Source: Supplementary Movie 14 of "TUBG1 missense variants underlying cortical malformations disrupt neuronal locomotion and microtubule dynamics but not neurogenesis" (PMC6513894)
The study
The authors examine missense variants in the γ-tubulin gene TUBG1 found in people with malformations of cortical development. They use in utero electroporation of mouse brains, a knock-in mouse, HeLa cells and skin fibroblasts from affected subjects.

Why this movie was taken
It belongs to a set of live recordings of microtubules in human fibroblasts, three unrelated controls and two subject-derived lines. This one shows fibroblasts from a subject carrying the heterozygous Tyr92Cys variant, transfected with EB3-GFP. EB3 is a microtubule plus-end-binding protein, so the GFP signal (white on black) marks microtubule plus ends. Single greyscale panel, spinning-disk confocal, 60x objective, 37 °C. The movie description says one image every 500 ms for 2 min; the Methods say every 200 ms for 2 min. The file has 601 frames. No clock, labels or scale bar in the frames shown.

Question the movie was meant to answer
How does the EB3-GFP signal behave over time in fibroblasts carrying the Tyr92Cys variant, for comparison with control fibroblasts?

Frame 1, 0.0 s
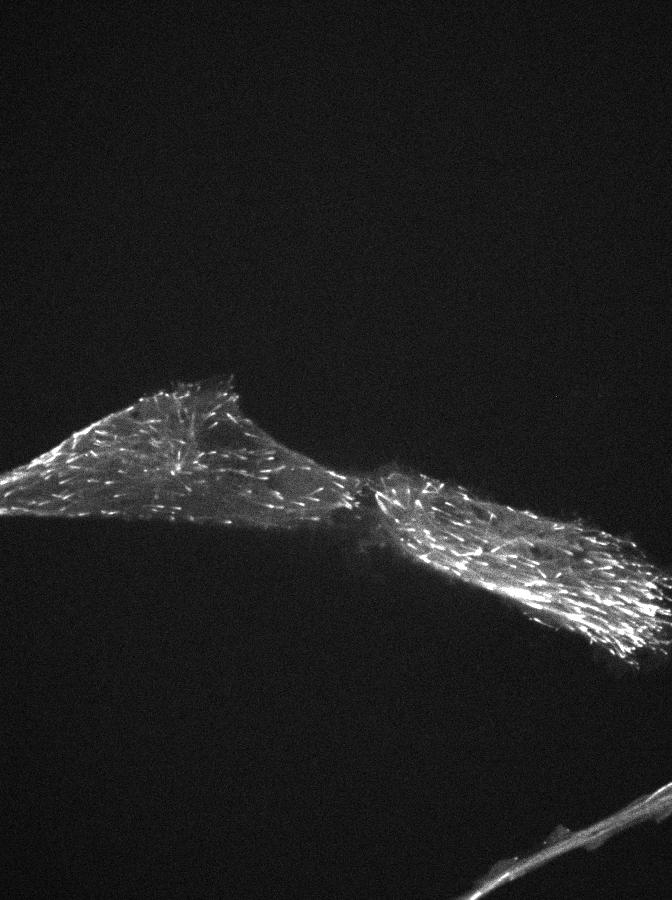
These are interphase skin fibroblasts whose microtubules are growing at many plus ends at once. γ-Tubulin, built into ring complexes mainly at the centrosome, templates new microtubules and stays near their minus ends. The plus ends extend by adding GTP-tubulin, and EB3 binds the short region just behind the tip where the nucleotide has not fully matured. Each EB3-GFP comet therefore marks a growing end and should fade when that end pauses or shrinks. One TUBG1 copy here carries Tyr92Cys, so the test is whether altered γ-tubulin changes how plus ends grow, although it acts mostly at the other end.

In the triangular cell, comets surround a bright focus, probably the centrosome, and extend into the tapering arms, so a radial array still forms. In its neighbour, comets lie mostly along the long axis and crowd toward the far end, as expected in a polarised fibroblast. Faint filaments between them suggest some EB3 also binds the microtubule lattice, probably where expression is higher. The thin third cell shows mainly continuous fibres, perhaps for the same reason or because its microtubules are tightly bundled. One frame cannot give growth speed, direction or persistence, and any defect must be judged against controls.

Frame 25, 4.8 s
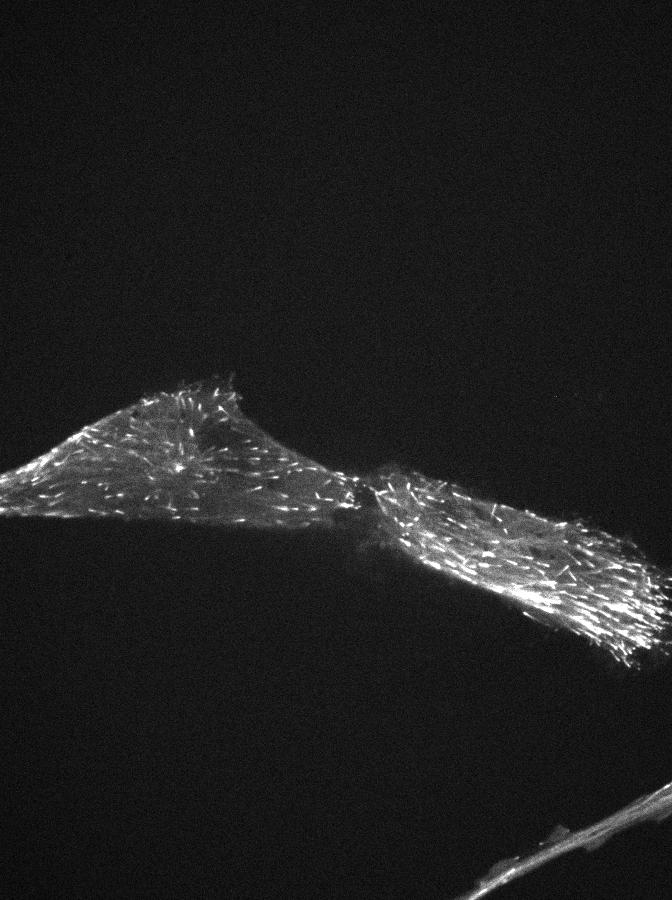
The microtubule arrays are renewing their growing ends while the cells hold their shape, so this is plus-end turnover rather than cell movement. In both broad cells the EB3 comets take up new positions from moment to moment, yet their overall density stays similar. Ends that start or resume growing are therefore probably balancing those that pause or shrink. Each comet advances because EB3 keeps binding newly added tubulin and leaving the older lattice behind, not because one EB3 patch is carried along.

In the triangular cell the bright focus stays put as the comets around it change, which strengthens its identification as the centrosome. Most comets in the neighbour follow its long axis, but some cross obliquely, so its microtubules are not uniformly parallel. The thin cell is also growing microtubules: over steady, lattice-like fibres, at least two brighter ends creep along the bundle toward its wider part. Active growth clearly persists with Tyr92Cys, but its rate needs tracking, a firm frame interval and comparison with controls.

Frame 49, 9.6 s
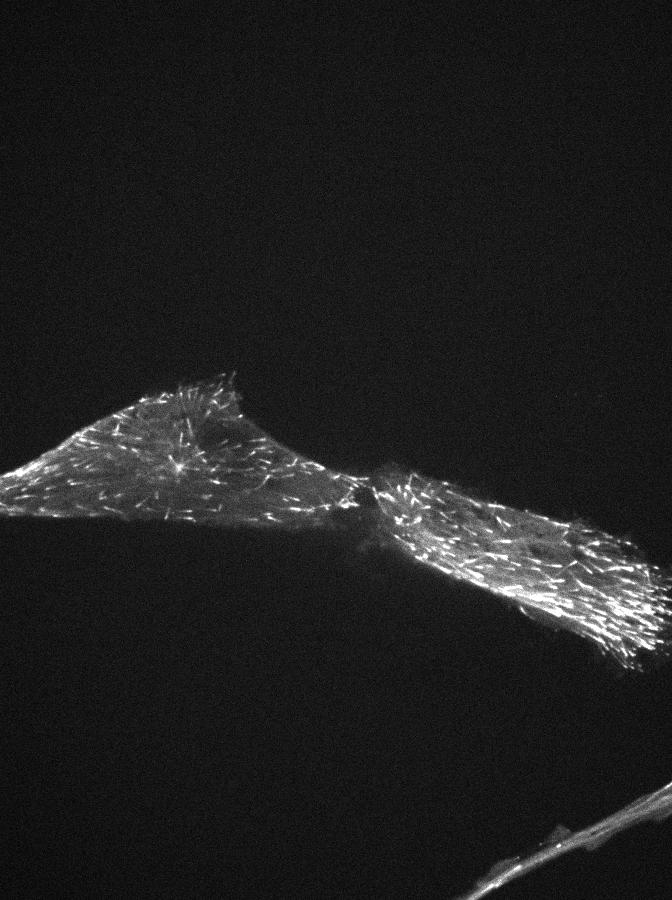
Individual microtubule ends keep growing for several seconds here, rather than flickering on and off at random. In the elongated cell, comets can be followed as they shift a short way, most of them toward the far end, with some oblique ones crossing the main array. This indicates sustained tubulin addition, with EB3 re-binding at the advancing tip, and an array whose plus ends mainly face the far end. Existing microtubules, actin bundles and the narrow cell shape probably guide this growth.

In the triangular cell, short EB3-positive rays flank the unmoving focus more clearly, and a file of two comets runs from it toward the peaked margin, beside a rounded, comet-poor area. Ends are leaving the centrosome, so γ-tubulin-dependent nucleation probably continues there. In the thin cell, bright ends keep advancing along the bundle toward its wider part. Comet density and cell outlines stay steady, and no collapse or disorganisation appears. A subtler change in growth rate or comet lifetime remains possible.

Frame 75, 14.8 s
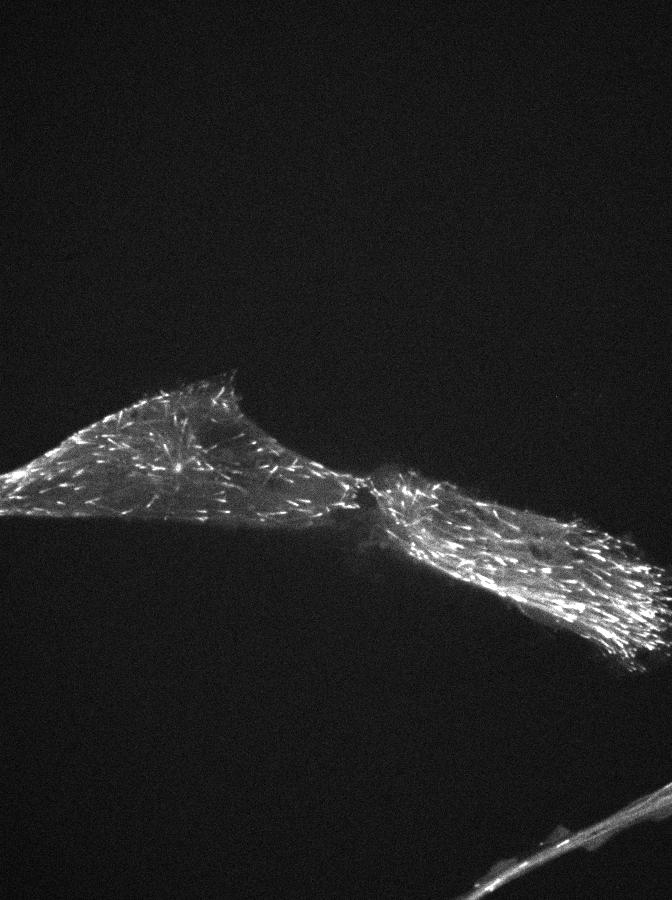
Microtubule growth stays in a near-steady state, and the far end of the elongated cell shows how that balance may be kept. Comets keep arriving there, yet the visible part of its edge does not advance, so ends that reach the cortex probably pause, turn or switch to shrinkage and lose their EB3 while others arrive behind them. Part of this end lies outside the field.

Along this cell's side margin, one end grows the opposite way, back toward the contact. Its curved EB3 streak bends inward and the tip enters the bright marginal bundle, leaving a faint line that dims over a few seconds. The array is therefore not of uniform polarity, and the fading need not mean that this end stopped growing.

Many comets in this cell are elongated. Comet length depends on growth speed and on how long new tubulin keeps its EB3-binding state, but high EB3-GFP expression can lengthen comets too, so this cannot be credited to Tyr92Cys.

The triangular cell keeps its fixed focus with changing rays around it, and ends keep advancing along the thin cell's bundle.

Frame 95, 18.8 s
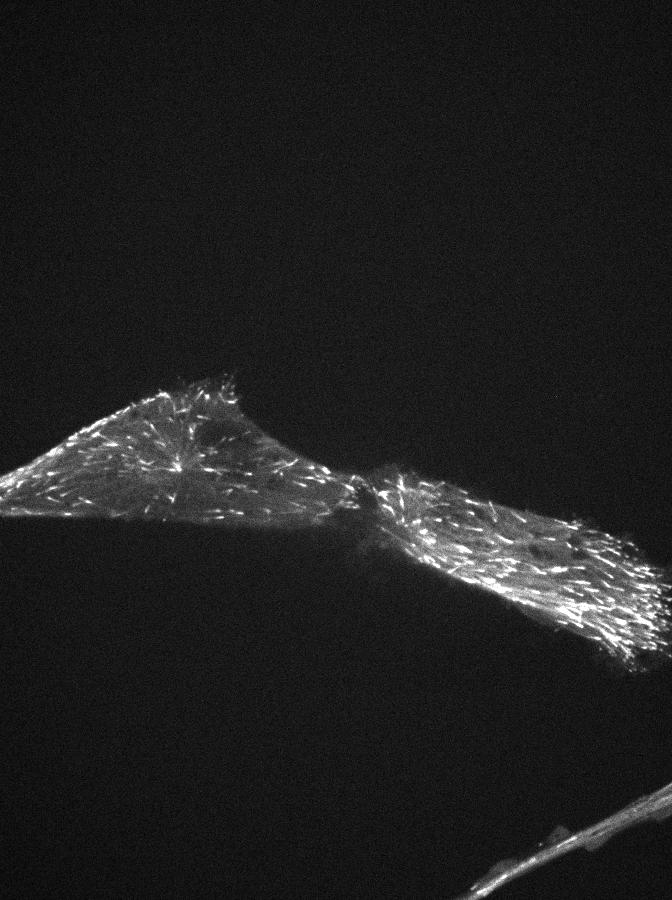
Plus-end growth continues at a similar density, and the elongated cell now shows how its array differs from end to end. Toward the far end, the comets stay nearly parallel. At the end beside the triangular cell, they point in several directions, and one bright, steep streak crossing the long axis lasts more than a second. Comets there move mainly outward from a shared region between the contact and the middle of the cell: some toward the contact, others toward the side margins or the far end. Microtubules are therefore probably fanning out from a nearby organising site, perhaps this cell's centrosome or Golgi, before cell shape and neighbouring filaments align them. No fixed focus is resolved, so bending at the contact may add to the mixture.

In the triangular cell, short EB3 streaks lie on several sides of the stationary focus, including just below it. The array there still looks radial, consistent with continued nucleation or with regrowth of anchored microtubules; EB3 alone cannot separate these. In the thin cell, bright ends travel steadily along the fibres, so growth within the bundle is clear.

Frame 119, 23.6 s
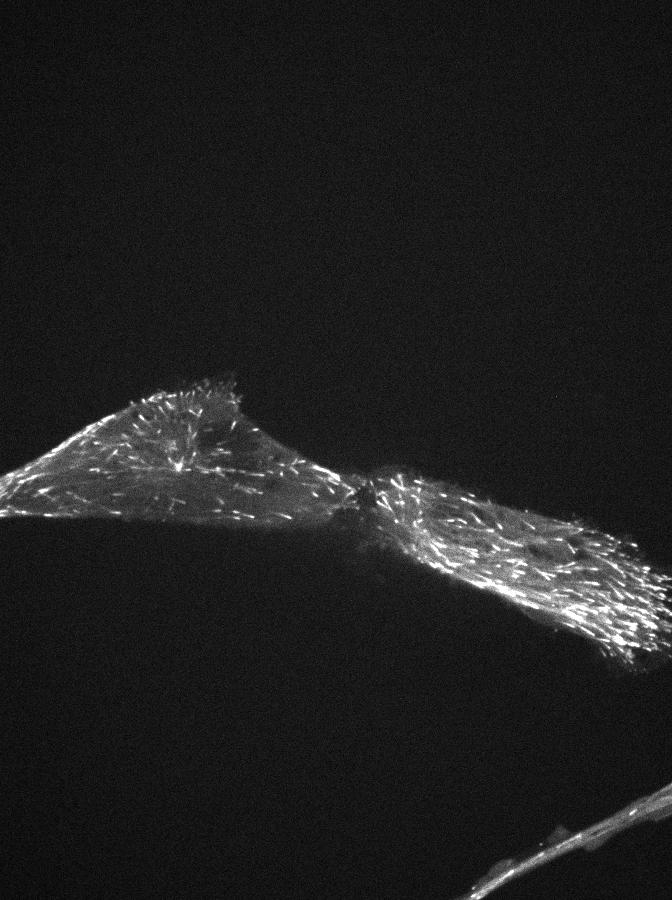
The triangular cell's centrosome is probably sending out fresh microtubule ends, the clearest sign so far that its organising activity continues with Tyr92Cys. Late in this interval, paired EB3 rays diverge from the fixed focus toward the nearby peaked margin. Beyond them, comets fan out nearly perpendicular to that edge, as expected if plus ends grow outward from a common origin. At the pace of tracked comets, crossing from focus to margin takes about 40 s, so the outer fan left the centre well before the new pair. Other ends lie along the cell's long sides, so cell shape appears to steer them. New γ-tubulin-templated microtubules and regrowth of anchored ones would look alike here.

In the elongated cell, the steep streak near the contact has given way to several separate, differently angled comets. It may therefore have been neighbouring ends overlapping, and the mixed orientation there persists. At the far end, dense, aligned comets keep turning over without visible edge advance. In the thin cell, an end now also travels away from the wider part, against earlier ones, so its bundle contains microtubules of opposite polarity.

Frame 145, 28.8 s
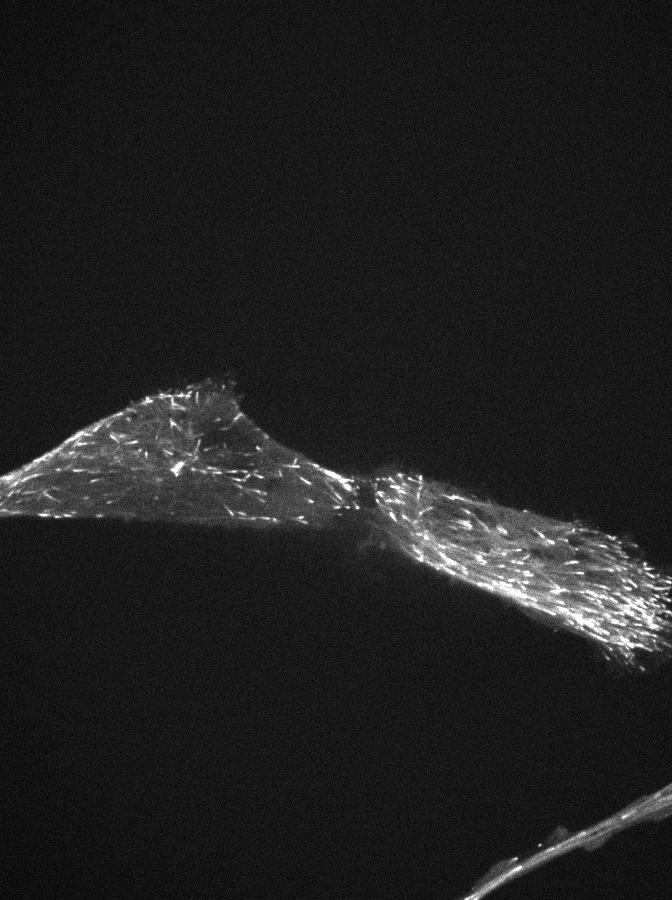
The fan of growing ends in the triangular cell was a passing group rather than a fixed structure. The ordered comets nearest the peaked margin give way to more mixed ones, some lying along the edge, and the paired rays beside the centrosome become less distinct. The leading ends probably reached the cortex and paused, turned or shrank, losing EB3. The focus stays in place and looks broader, which could reflect several ends overlapping near their origin or a small focus change. Because the outer fan and the rays at the focus are ends of different age, their changes together do not show that output rises and falls.

In the elongated cell, comets near the contact skirt an oval, comet-poor area, possibly the nucleus or another bulky organelle deflecting microtubules. Comets approach the contact from both cells but none visibly crosses, as expected for separate cytoplasms. Far-end growth continues, and ends move in both directions along the thin cell.

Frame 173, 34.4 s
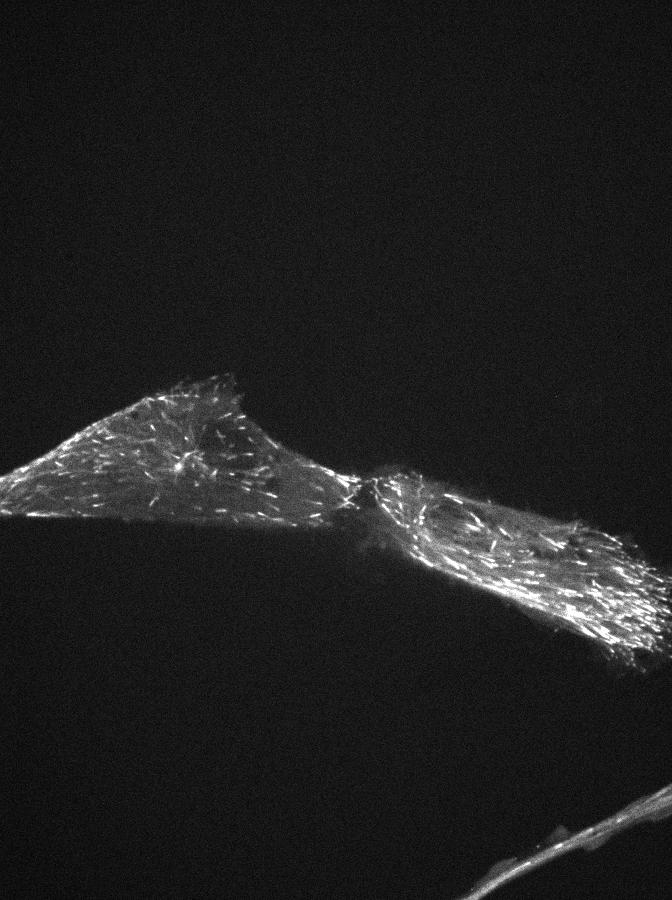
The triangular cell's centrosome is again surrounded by growing ends, now spread over several directions rather than in one fan. The wedge-like focus resolves into a smaller spot with short EB3 rays around it, some pointing toward the peaked margin, and separate comets lie farther out. The earlier broadening was therefore probably several ends overlapping near their origin, which have since grown apart, though a small focus change could contribute. This supports continuing outgrowth from one site with Tyr92Cys present, but does not show whether γ-tubulin starts each microtubule anew.

In the elongated cell, comets trace the border of the oval area, while a few lie within it, so the obstacle probably deflects many microtubules but lets others pass above or below. A steep comet appears beside it about four seconds before the end and grows toward the nearest side margin, across the main array. At the contact, EB3 streaks from the two cells now nearly meet; overlapping protrusions would explain this better than shared cytoplasm. Far-end turnover and two-way growth in the thin cell continue.

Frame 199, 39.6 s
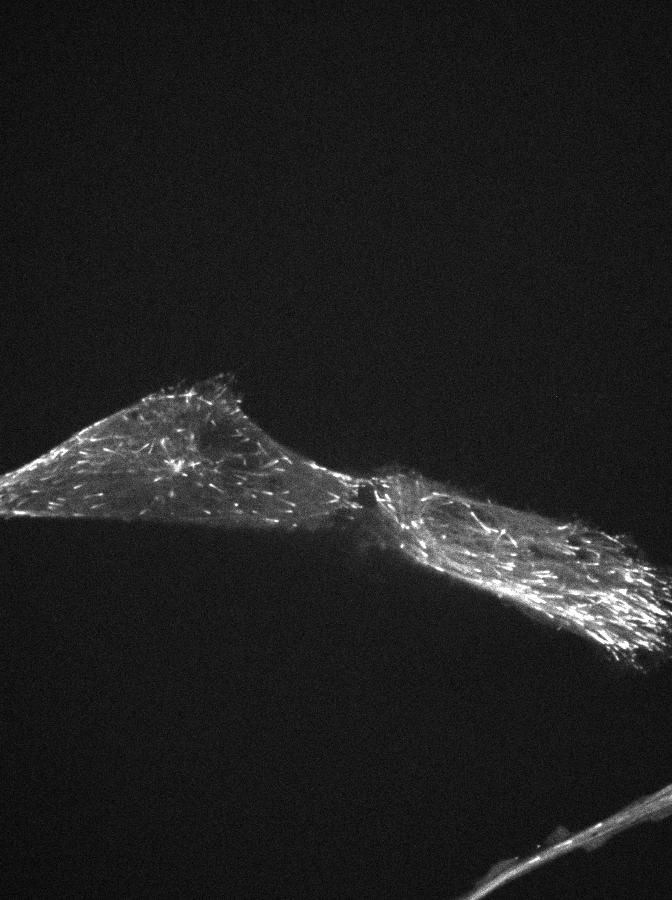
Microtubule ends beside the oval area of the elongated cell are growing in crossing directions, so this part of the array contains differently oriented tracks. The steep comet seen earlier keeps advancing toward the nearest side margin while a neighbouring oblique one moves toward the far end. Their EB3 streaks briefly form an inverted V. The steep one's trailing part then fades as its tip reaches the crossing and starts to pass it, so this is EB3 leaving the ageing lattice behind a growing end rather than an end slowing down.

Along the oval's border, separate streaks give way to one long curved one. Several ends probably follow the same path or a bent microtubule, strengthening the idea of deflection around a bulky organelle.

In the triangular cell, rays still surround the fixed centrosome, and comets gather briefly at the peaked margin. At the contact, the nearly meeting streaks are gone and a dark gap separates the cells, supporting separate cytoplasms. Far-end growth continues, as do ends moving both ways in the thin cell.

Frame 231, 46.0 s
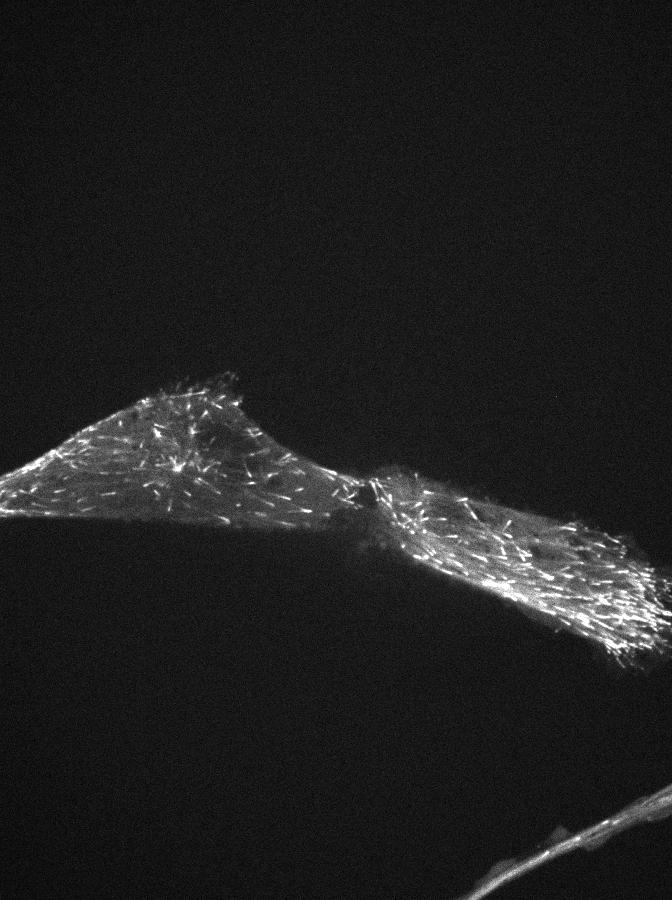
Microtubule plus ends near the elongated cell's contact end are growing in a denser, more mixed cluster. Between the contact and the oval area, short EB3 comets multiply over the last few seconds and point in several directions. Tracked ends there still move mainly outward from a shared region, which favours a nearby centrosome or Golgi-linked organising site over chance crossing of tracks, although no fixed focus is resolved. The long curved streak at the oval's border breaks into separate comets, supporting several ends sharing a path rather than one bent microtubule. Beside the oval, the steep comet has emerged past the crossing and continues toward the side margin, and a faint EB3-positive line links other comets, probably showing weak lattice binding along a microtubule or bundle.

In the triangular cell, rays still spread from the fixed centrosome, so outgrowth continues. A long streak lies along the peaked margin, consistent with ends turning along the cortex, while crossing comets gather in the arm near the contact. The dark gap persists. Far-end turnover continues, and oppositely moving ends converge along the thin bundle.

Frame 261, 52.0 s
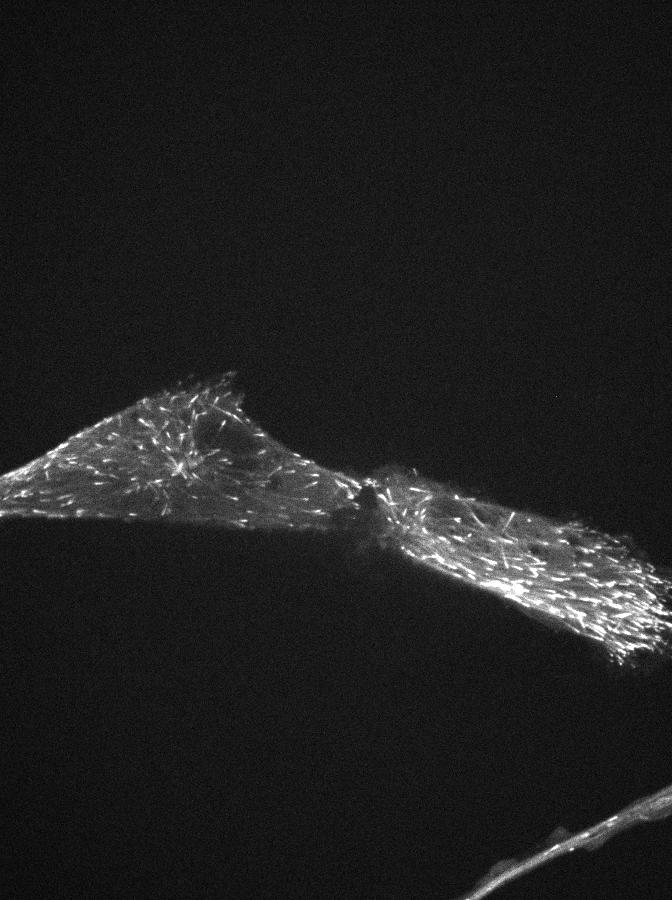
The triangular cell's centrosome keeps sending out growing ends, which are easier to see by the close. After moments with only a few short rays, a long oblique streak extends from the unmoving focus, and EB3 streaks become more numerous, pointing toward the peaked margin and the opposite side. Small focus changes could contribute, so this need not be a burst of new starts.

Beside the centrosome, the rounded, comet-poor area is edged by a faint curved EB3 line. Microtubules probably bend around the nucleus or another bulky organelle, with weak lattice binding revealing their path.

In the elongated cell, the oblique comet near the oval area thins into a long, fainter line, perhaps because its end slowed or left focus while lattice-bound EB3 remained. The steep end beside it keeps growing toward the side margin at about the usual comet pace; a comet normally advances less than its own length in several seconds, so its progress is easy to miss. Its longer streak shows more EB3 remaining behind the tip. Mixed growth near the contact and far-end turnover persist, with no overall loss of growing ends.

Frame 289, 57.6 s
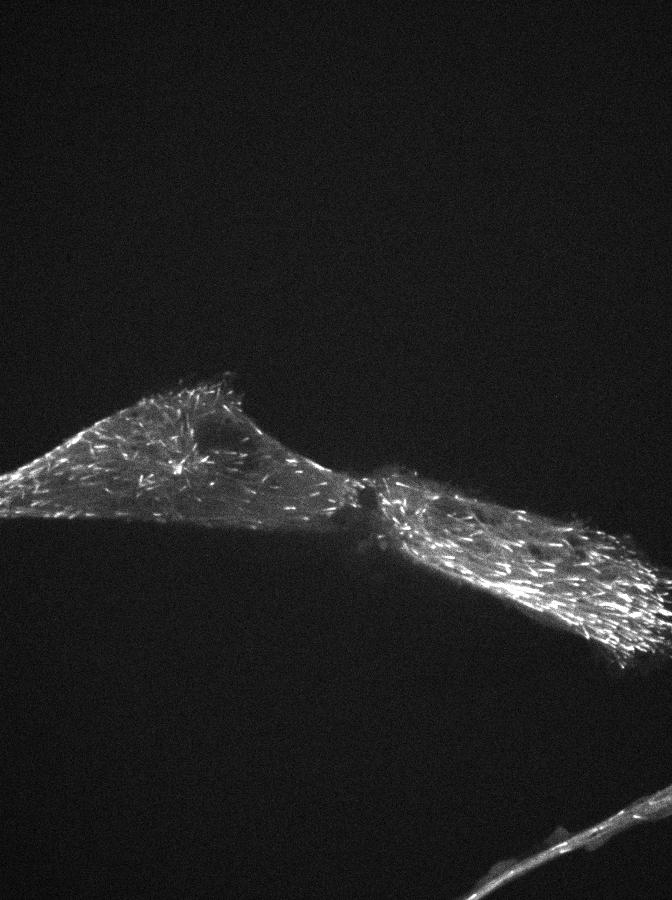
The long-followed steep microtubule end in the elongated cell reaches the side margin and turns along it. Its EB3 streak touches the margin at about 54.5 s, then bends over the next two seconds until the bright tip points toward the far end, while the old steep part of the streak fades. The cortex therefore redirects this end instead of stopping it, and a crossing microtubule is converted into one aligned with the cell. The long oblique line beside it also fades, so any lattice-bound EB3 there was temporary.

Over the oval area, a curved comet appears and progresses toward the far end, supporting the idea that some microtubules pass above or below this obstacle while bending.

In the triangular cell, fewer comets surround the fixed centrosome, while short comets lie near the peaked margin, many pointing toward it. These are different ends: at their measured pace, those leaving the focus a few seconds ago cannot yet have crossed to the margin. Far-end turnover and the dark gap persist, and the thin bundle gains more separate bright ends.

